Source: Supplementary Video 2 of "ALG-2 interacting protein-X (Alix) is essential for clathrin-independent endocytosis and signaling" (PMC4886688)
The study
The authors use mouse embryonic fibroblasts (MEFs) from Alix knock-out mice to test what Alix, a cytoplasmic protein with many binding partners, does in the uptake of different cargoes and in endosomal trafficking.

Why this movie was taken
It follows Alix in a live cell exposed to cholera toxin B chain (CTxB), which binds GM1 gangliosides at the plasma membrane and is then taken up; a companion movie shows a resting cell. An Alix knock-out MEF expressing GFP-Alix (green) was given CTxB-TRITC (red) before filming; overlap looks yellow to orange. Single panel, spinning-disk confocal, labelled "+CTxB". The printed clock runs from 03:23 to 10:13 (read as min:s) over 202 frames, about 2 s apart. The legend instead says filming began 5 min after CTxB and lasted 5 min, so what clock zero means is unsure. No scale bar is visible in the frames supplied.

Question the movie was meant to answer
In a cell exposed to CTxB, where are GFP-Alix and CTxB over time, and is there any relation between the two signals in place or timing?

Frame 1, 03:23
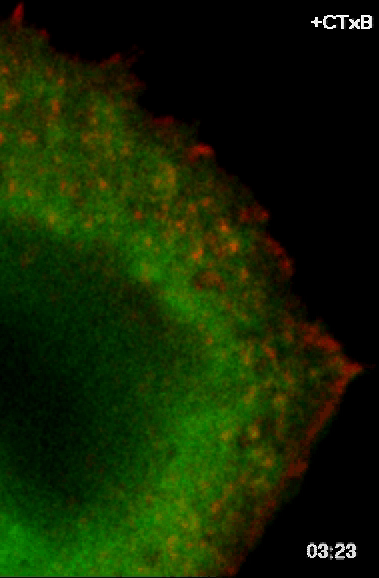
This is part of a fibroblast lacking its own Alix and supplied with GFP-Alix, caught while it takes up cholera toxin B. CTxB is a pentamer that can bind several GM1 gangliosides at once. In other cells it enters by clathrin-dependent and clathrin-independent routes, reaches early endosomes, and partly travels on to the Golgi. Alix has no transmembrane anchor; it is largely cytosolic and is brought to membranes by partners such as endophilins, ESCRT-III proteins and the lipid LBPA. The experiment asks whether Alix gathers where CTxB binds, enters or is sorted. The resting companion movie shows this same cell without CTxB and its clock ends at 01:01, so if the clock ran on, CTxB has been present for at most about 2 min 20 s, less than the legend's 5 min.

Uptake seems already under way: CTxB lines the plasma membrane, strongest at the pointed corner and small edge protrusions, while many CTxB puncta, probably early endosomes, lie in the peripheral cytoplasm. Some could still be surface patches or invaginations. GFP-Alix fills the cytoplasm as a grainy pool around a large dim region. Its darkest core is probably nucleus, which a fusion this large would not enter by diffusion; the graded zone around it holds a few faint CTxB puncta and is probably cytoplasm overlapping it. The rim is mostly CTxB. Many inner puncta show both signals, but Alix is everywhere there, so overlap alone does not show recruitment; local Alix enrichment that appears or moves with CTxB would be better evidence.

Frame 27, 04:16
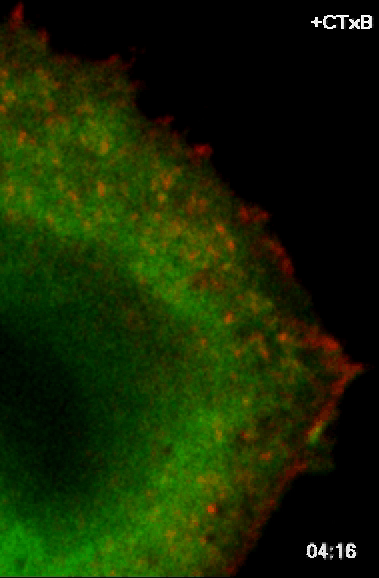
The cell edge has become active just below the pointed corner, and GFP-Alix has gathered there for the first time in this movie. By about 03:58 a thin, faint protrusion with little CTxB bulges past the CTxB-lined membrane. It grows through 04:08, when a weak Alix signal shows near its base, and by 04:16 a short Alix streak lies along the CTxB-rich line, about three times brighter than the cytoplasm just inside it. That makes it better evidence of local enrichment than the overlap over inner puncta.

The protrusion is probably an actin-driven ruffle. Alix is known to bind actin regulators and endophilin, either of which could bring it here. But a ruffle folding back would also put more cytosol and membrane into the optical section. CTxB along the same stretch brightens too, by about 1.4-fold against roughly 2.5-fold for Alix, as extra folded membrane would make it do. CTxB was already on this edge before Alix came, yet it need not be the trigger: the companion recording of this cell shows a shifting Alix-bright band at the edge before any CTxB was added.

Deeper CTxB puncta shift and change brightness, with no clear net movement toward the nucleus.

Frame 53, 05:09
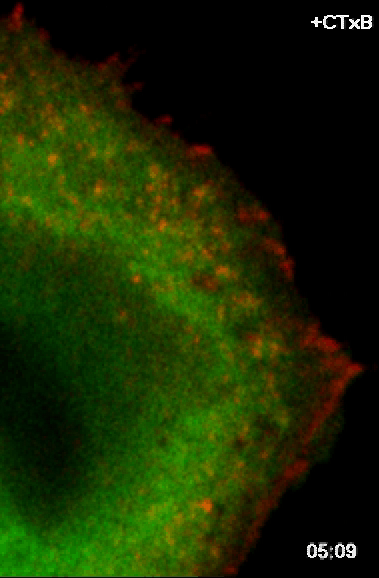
The Alix gathering at the edge proves short-lived and ends with the protrusion. The streak shrinks to a spot by 04:25, is still there at 04:35, and is gone by 04:43, while CTxB stays along the same line. Alix therefore came and went within roughly half a minute on membrane that kept its CTxB, so CTxB alone does not hold it there. The protrusion draws back over the same seconds, from fully extended at 04:20–04:28 to flat by 04:44, which ties Alix to the folding or withdrawal of this membrane. A low fringe passes farther along the edge, and by 05:09 a new CTxB-poor protrusion is rising where the first one was, without an Alix streak.

A second Alix-rich patch appears farther inside, behind the CTxB-lined edge above the corner, beside CTxB puncta already there. Alix is strongest near 04:33–04:36 and CTxB a few seconds later, near 04:40; by 05:09 CTxB dominates. This could be brief Alix recruitment to CTxB-carrying endosomes, or a ruffle or vesicle cluster crossing the focal plane. No track links the patch to the edge streak.

A few CTxB puncta now lie at the inner border of the Alix-rich cytoplasm, but their route there cannot be followed.

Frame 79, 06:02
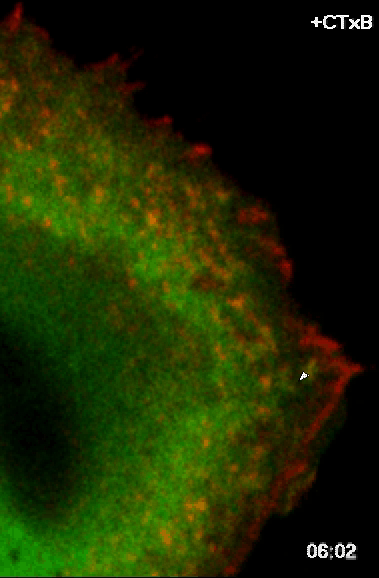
GFP-Alix is gathering at two small sites in the Alix-poor cytoplasm behind the pointed corner. A streak just inside the corner becomes visible by about 05:40; CTxB is barely raised there at first but rises within seconds, so both mark it by 05:48 and at 06:02. A second Alix-rich spot, also raised in CTxB, lies a little farther in, and this is the one the authors' arrowhead points to. Both sites lie nearer the corner than the earlier patch, so a broad stretch of this cytoplasm is active, perhaps where membrane is ruffling or being internalised. Similar small Alix spots were present here in the same cell before CTxB was added, so CTxB is not required for them.

At the edge, the CTxB-poor protrusion extends most near 05:17–05:25 and draws back with little Alix. A second one, farther along, swells until about 05:58, and Alix begins to line its rim as it starts to withdraw.

The deeper cytoplasm gradually becomes richer in CTxB, although individual puncta jostle without a clear inward path. One CTxB-positive, Alix-poor compartment, probably a vacuole since the resting cell already had an Alix-free body there, persists throughout, so not every CTxB-bearing structure gathers Alix.

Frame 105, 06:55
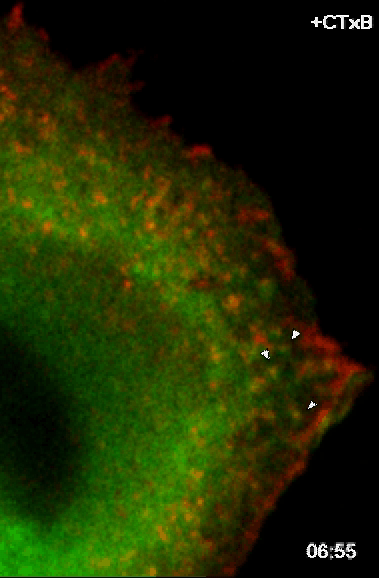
GFP-Alix now gathers at several sites around the pointed corner, both along the edge and inside it. As the lower protrusion flattens, Alix lines its rim from about 06:08 to 06:29, and CTxB there almost doubles by 06:20. Alix then fades there as the band's brighter part shifts toward the corner, where a new thin, CTxB-poor protrusion swells until about 06:47 and folds back by 06:55. This looks like ruffling passing along the edge, probably actin-driven, with Alix most visible where the membrane is folding. Both signals rise together, so thicker folds could contribute.

Inside the corner, the Alix streak becomes a compact spot carrying both signals by 06:29; Alix then falls faster than CTxB and the spot disperses. The inner spot marked by the authors has lengthened into a strand by about 06:06. The strand carries CTxB as well as Alix and slides toward the lower edge from about 06:29, with the arrowhead following, then shortens to a mixed spot by 06:55. It may be a tubular carrier. Farther back, a small punctum gains Alix and CTxB together between about 06:50 and 06:55. Just inside the edge above the corner, another Alix-rich spot appears at 06:41 with almost no CTxB at first, so Alix can begin to cluster without obvious CTxB.

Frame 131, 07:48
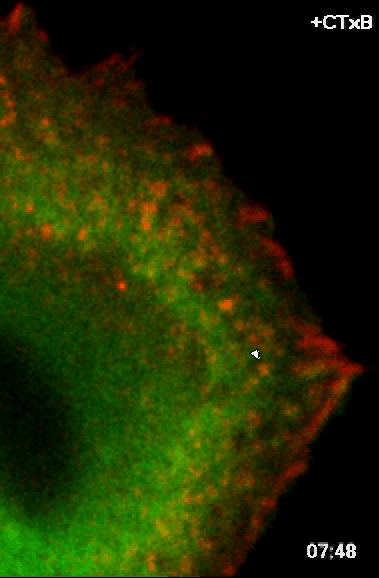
GFP-Alix leaves most of the cell edge again, while a punctum behind the corner keeps its CTxB and loses much of its Alix excess. Along the edge, the Alix band travels the last stretch toward the corner as a thin protrusion spreads around it. The protrusion is widest near 07:03–07:11, Alix just below the corner peaks at 07:09–07:17, and the edge is almost flat by about 07:30. At 07:48 only a weak Alix segment remains beside the corner. This repeats the earlier cycle and keeps Alix tied to ruffling, probably actin-driven, more than to CTxB itself; extra cytosol in the fold remains possible.

Behind the corner, the punctum can now be followed frame to frame. Its Alix excess over nearby cytoplasm is largest near 07:00 and falls to about a third by 07:45, while its CTxB excess is kept and the punctum creeps inward. That fits an endosome shedding Alix as it matures, although it also moves into denser cytosolic Alix, which lowers contrast. The mixed spot left by the strand stays nearer the edge.

Farther in, a CTxB punctum near the inner border of the Alix-rich cytoplasm brightens with little Alix and edges slowly inward, so CTxB can concentrate without lasting Alix enrichment.

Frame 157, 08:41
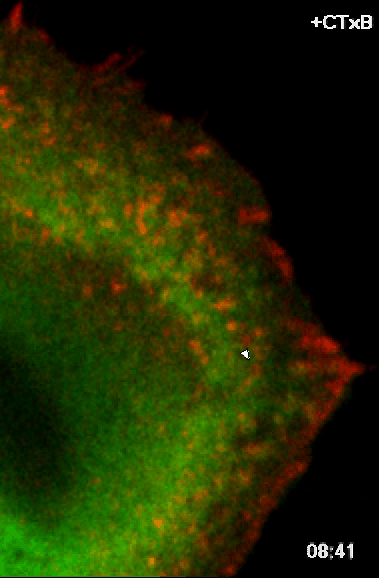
CTxB is becoming more evident on the inner side of the Alix-rich cytoplasm, while GFP-Alix makes no clear new gathering at the edge. From about 08:15 an elongated pair of CTxB puncta strengthens at that inner border, with no matching Alix enrichment, and further faint puncta show nearby by 08:41. Deeper delivery of endosomes would explain this, but no track links them to the edge, so movement into focus is possible. The established punctum there hardly moves and ends dimmer.

Nearer the edge, CTxB forms an arc between about 07:56 and 08:15, then looks like separate puncta by 08:33. This could be a tubular endosome breaking up or aligned vesicles dispersing. The authors' arrowhead shifts slightly inward with a punctum that becomes less distinct, suggesting slow inward drift.

A smooth, CTxB-poor protrusion spreads above the corner from about 08:23 without an obvious Alix streak. This weakens the link between Alix and ruffling: protrusion alone is not enough, and membrane folding may matter more.

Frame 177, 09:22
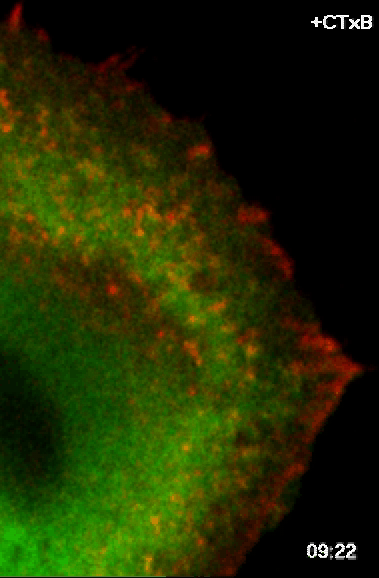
The cell is pulling back its edge above the pointed corner, with no clear GFP-Alix streak there. The smooth protrusion draws in from about 08:55, leaving CTxB-rich patches standing out at the edge; these are probably membrane held at adhesions or small folds. Neither extension nor withdrawal is therefore enough to gather Alix. Below the corner, by contrast, a faint Alix band lines the outer side of the CTxB-rich membrane from about 08:55 to 09:07, then fades as a small CTxB-poor protrusion spreads farther along by 09:22. Alix's visits remain brief and local, though extra cytosol in a fold could still explain this weak one.

Deeper in, the brightest CTxB punctum at the inner border hardly moves and stays Alix-poor, while its fainter neighbour is lost. The elongated pair nearby persists, so these probably are slow or tethered endosomes. Toward the periphery, a branched CTxB cluster changes shape and thins, suggesting tubules or touching vesicles rearranging, without a matching Alix burst.

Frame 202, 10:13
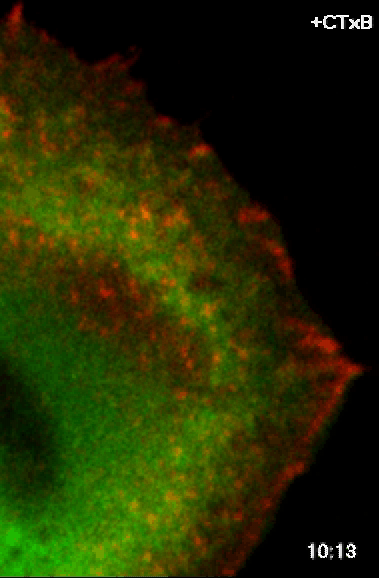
CTxB has built up in the zone on the inner side of the Alix-rich cytoplasm, and that zone is becoming poor in Alix. CTxB there, as a diffuse signal with many small puncta, now averages about three times its level at 03:23, the latest step of a steady rise. GFP-Alix in the same zone drops further while the dim cytoplasm beside it keeps its Alix, so the loss is local, although organelles moving into focus could still cause it. The long-lived bright punctum lies within the zone and continues its slow inward creep, and a thin CTxB strand beside it, possibly a tubule, persists. CTxB passes through recycling endosomes before the Golgi in other cells (PMC3704519), so this may be recycling or Golgi-region membrane that excludes cytosol, but no marker identifies it. Toward the periphery, the branched CTxB cluster separates into two groups by about 09:46.

At the edge, the small protrusion below the corner draws back, and a short Alix streak flares on it, doubling by 09:24–09:28 and gone soon after 09:32. Once more Alix appears as membrane withdraws. A small mixed Alix–CTxB spot appears just inside the corner around 09:46 and fades by the end.

Over the movie, Alix visits the periphery briefly and locally, whereas CTxB persists at the membrane and inside without lasting Alix enrichment. A causal link remains unproven.

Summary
CTxB binds GM1 at the fibroblast surface and is carried inward, while GFP-Alix is mostly a cytosolic pool that can be brought to membranes by partners. At 03:23 CTxB already lines the membrane and fills many puncta, probably endosomes, so the first uptake is not seen. Alix gathers along the edge below the pointed corner at 04:16 and is gone by 04:43, as the protrusion there draws back. An Alix band next travels along the edge toward the corner between about 06:08 and 07:20, and shorter streaks flare near 09:01 and 09:28. These accompany probable ruffling, mostly its withdrawal. Small Alix-rich spots form inside the edge near 04:35 and from 05:40 on. CTxB rises steadily in the inner cytoplasm from the start; late in the movie a zone inside the Alix-rich cytoplasm holds three times its first CTxB level and loses Alix, possibly a recycling or Golgi region. The dark core shrinks gradually, so a slow focus or shape change may contribute.

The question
The movie answers partly. CTxB stays at the membrane and in puncta throughout and becomes more abundant deeper. Alix fills the cytoplasm, with brief enrichments at the edge and behind the corner that lie on or beside CTxB. At the edge both signals rise together, Alix proportionally more, then Alix leaves and CTxB stays. In the one punctum followed from about 06:50 to 08:40, Alix and CTxB rise together, then the Alix excess fades over about a minute while CTxB is kept and the punctum creeps inward. Alix thus seems to visit CTxB-bearing membrane transiently. CTxB is not needed for such visits: the one-minute resting movie shows this same cell with an Alix-bright edge band and small Alix spots behind the corner before CTxB. Whether CTxB makes them more frequent needs longer resting recordings and more cells.

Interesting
1. Alix bands appear mainly where protrusions withdraw (04:16–04:36, 06:08–06:29, 07:09–07:17, 09:24–09:28), whereas a smooth protrusion above the corner (08:23–08:55) lacks one both while spreading and while withdrawing. Alix may sense folding membrane, or local calcium, since calcium-bound ALG-2 recruits ALIX to membranes in vitro (PMC9436306). Confidence is low to moderate, since folds add cytosol. Co-image free mCherry as a volume control, plus calcium, actin and endophilin markers.

2. CTxB-rich patches above the corner keep nearly the same positions from 03:23 to 10:13 while the membrane between them extends and withdraws. They could be adhesion-linked GM1 domains or stable folds. Their persistence is clear, but their identity is a guess. Test with paxillin imaging, photobleaching of CTxB and electron microscopy.

3. The late inner CTxB zone loses Alix while cytoplasm beside it does not (10:13), which could mean that sorting beyond the periphery needs no sustained Alix enrichment. Confidence is low because organelles may have moved into focus. Record z-stacks with Golgi and Rab11 markers, and compare CTxB arrival in knock-out cells with and without Alix.

